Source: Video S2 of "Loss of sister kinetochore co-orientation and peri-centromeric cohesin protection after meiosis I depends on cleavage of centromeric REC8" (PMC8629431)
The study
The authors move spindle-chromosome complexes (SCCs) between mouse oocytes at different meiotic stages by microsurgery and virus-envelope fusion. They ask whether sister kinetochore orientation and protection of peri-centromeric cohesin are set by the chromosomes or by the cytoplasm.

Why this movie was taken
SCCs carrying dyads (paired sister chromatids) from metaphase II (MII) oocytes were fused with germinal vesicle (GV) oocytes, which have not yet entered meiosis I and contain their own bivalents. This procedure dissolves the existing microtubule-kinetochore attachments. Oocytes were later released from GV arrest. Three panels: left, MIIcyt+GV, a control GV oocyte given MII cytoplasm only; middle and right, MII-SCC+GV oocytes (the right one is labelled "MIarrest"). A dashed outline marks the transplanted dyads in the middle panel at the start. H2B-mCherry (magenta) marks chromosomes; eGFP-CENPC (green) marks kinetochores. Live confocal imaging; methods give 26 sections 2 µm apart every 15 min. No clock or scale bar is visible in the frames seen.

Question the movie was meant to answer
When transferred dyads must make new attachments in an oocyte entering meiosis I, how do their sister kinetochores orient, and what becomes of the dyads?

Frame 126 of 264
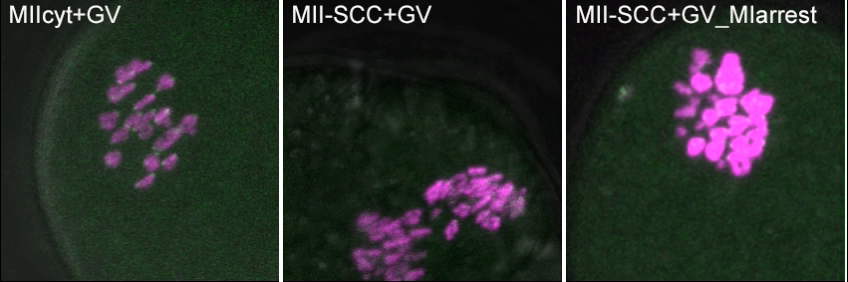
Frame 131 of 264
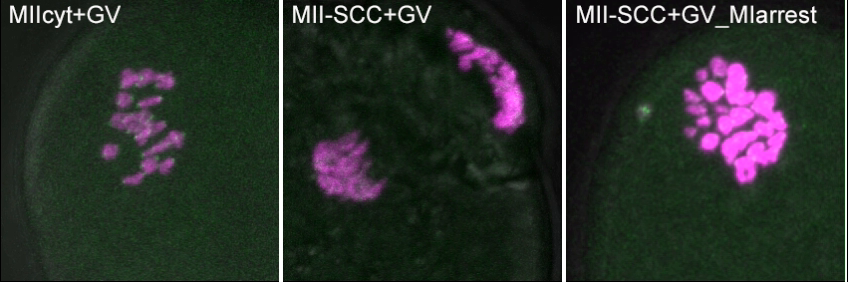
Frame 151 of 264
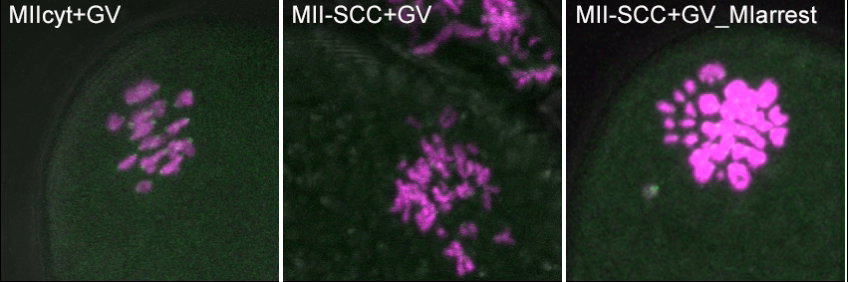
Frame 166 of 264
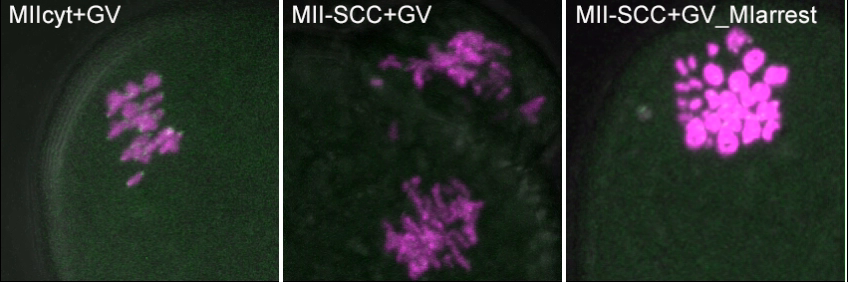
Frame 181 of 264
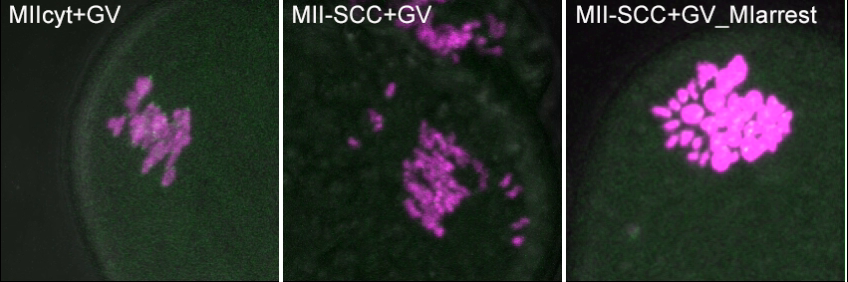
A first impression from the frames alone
The time of the donor sister split is not visible: biorientation at anaphase I and later falling apart of unprotected dyads look the same. Seen: no body is left between the two sets at frame 131, each set is a merged mass, and strays are clear only from about frames 151-172. Inference: two histories fit. Sisters may have bioriented and parted at anaphase I. Or dyads may have gone whole to one pole, lost unprotected peri-centromeric cohesin to separase, and come apart when the metaphase II spindle pulled on them. The first tests orientation and the second tests protection, which are the study's two questions. The notes favour the first without excluding the second.

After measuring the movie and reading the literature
Moment when transplanted sister chromatids part is under-sampled
In this one oocyte the film catches the first division in a single snapshot and no transplanted sister pair can be followed through it, so the film alone cannot show whether sisters were pulled apart then or came apart later, although one oocyte in a companion movie points to the earlier time.

Transplanted metaphase II dyads can lose their sister pairing in two ways here. Their kinetochores may face opposite poles and be pulled apart at anaphase I, or a dyad may go whole to one pole, lose unprotected cohesin, and come apart later. The deciding test, following donor sister centromeres through anaphase I, cannot be run on this movie: donor pairs tracked, 0, in the one oocyte that divides. The first reader's claim holds for that oocyte.

Each time point is repeated for five frames, and Methods give 15 min per time point. Anaphase I fills one time point: metaphase at frame 121, mid-anaphase at 126, two sets at 131 with nothing between. 'Merged masses' fits 131 but not 126, where rods are resolved and typical half-width has fallen from 5 to 3 pixels. Host bivalents also divide then, so thin rods do not identify donor sisters.

The reader missed a partial donor label. At frames 81-86 one class of bodies is much dimmer, most simply the donor dyads. The ratio climbs from 0.17 to about 0.46 by frame 121, fading just before it is needed; donor counts per pole are not possible.

Later frames lean towards an early split: rods are loose at 146-156, before the tight metaphase II plate. Against it, a dim two-armed body at 151 may be a dyad still whole. The distance of dim bodies from the plate gave no support either way.

In Video S1, in the one oocyte where donor dyads keep their own spindle, the donor plate at frame 56 becomes two thread-linked sets at 61-66, as host bivalents divide. The threads suggest sisters parting at anaphase I, though pairs were not tracked. That host was already in meiosis I, so it does not settle fresh attachment in GV hosts. For those, the paper reports mostly bioriented dyads in arrested oocytes (S1F, n=15) and single chromatids in 5 of 5 that divided.

Fig S1D omits anaphase, and end-state chromatids do not date the split. The paper's own data show chromatids can form without biorientation when centromeric REC8 is removed, and PMC8013787 finds cohesion loss without tension. The gap is real but narrowed by the authors' other data. I put early splitting of most dyads in this oocyte at about 85%, and late separation of one or a few at 10-15%. This is a sampling limit, not a new phenomenon; only the note about S1D and the movie is left as new.

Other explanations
1. Whole dyads went to one pole and fell apart later (about 7% for most dyads; 10-15% for one or a few). FOR: in the paper 10% of CEN-REC8-depleted bivalents, none bioriented, gave individual chromatids; PMC8013787 reports sister-centromere separation without tension; the two-armed body at 151. AGAINST: threads in Video S1; S1F; loose rods before a tight plate. Not excluded.
2. Sister cohesion lost before anaphase I (about 5%). FOR: dyads sat 2-4 h in GV arrest. AGAINST, weakly: dim bodies at frame 86 mostly sum to about 1,900-4,100, near my rough dyad estimate of 3,600 (half a ~27,000 bivalent times 0.27), and 11-16 dim bodies are seen at 81-86, not 40; some are hidden.
3. Loose bodies are host dyads or damaged chromatids (about 3%). AGAINST: no comparable strays seen by eye in the one MIIcyt+GV control; not quantified.

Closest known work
PMC8629431 (source, opened) is nearest: same experiment; Video S1 bears on timing for MI hosts, not GV hosts. What is left as new: only the remark that S1D lacks an anaphase image and that Video S2 does not date the split; no new biology.
PMC8013787 (opened, passages): APC/C activation in nocodazole separates sister centromeres at meiosis II; it cites Paliulis and Nicklas 2004 for insect spermatocytes. Same: cohesion loss can be uncoupled from pulling. Differs: no transfer into meiosis I.
PMC12436617 (opened, passages): active separase at metaphase II splits nearly all dyads, so MII dyads are largely unprotected. Same: explains why donors lose cohesion. Differs: separase expression, no transplantation.
PMC8013791 (Gryaznova 2021): not in the open collection, not checked.

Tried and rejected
Dividing red signal between poles: sets are clipped by the frame and differ in brightness. Distance of dim bodies from the plate: came out uninformative and gives no support for biorientation; dim scatter equals bright scatter at 121 (22.6 against 22.8 px) and is larger at 101, 106 and 116, with an ill-defined axis (aspect 1.03-1.55). Green kinetochore spots: background threshold failed in left and middle panels. Stray brightness as a one-or-two-chromatid test: donor labelling rises with time. Arrested panel as a no-anaphase control: 29-59% of chromatin pixels saturated, counts erratic.

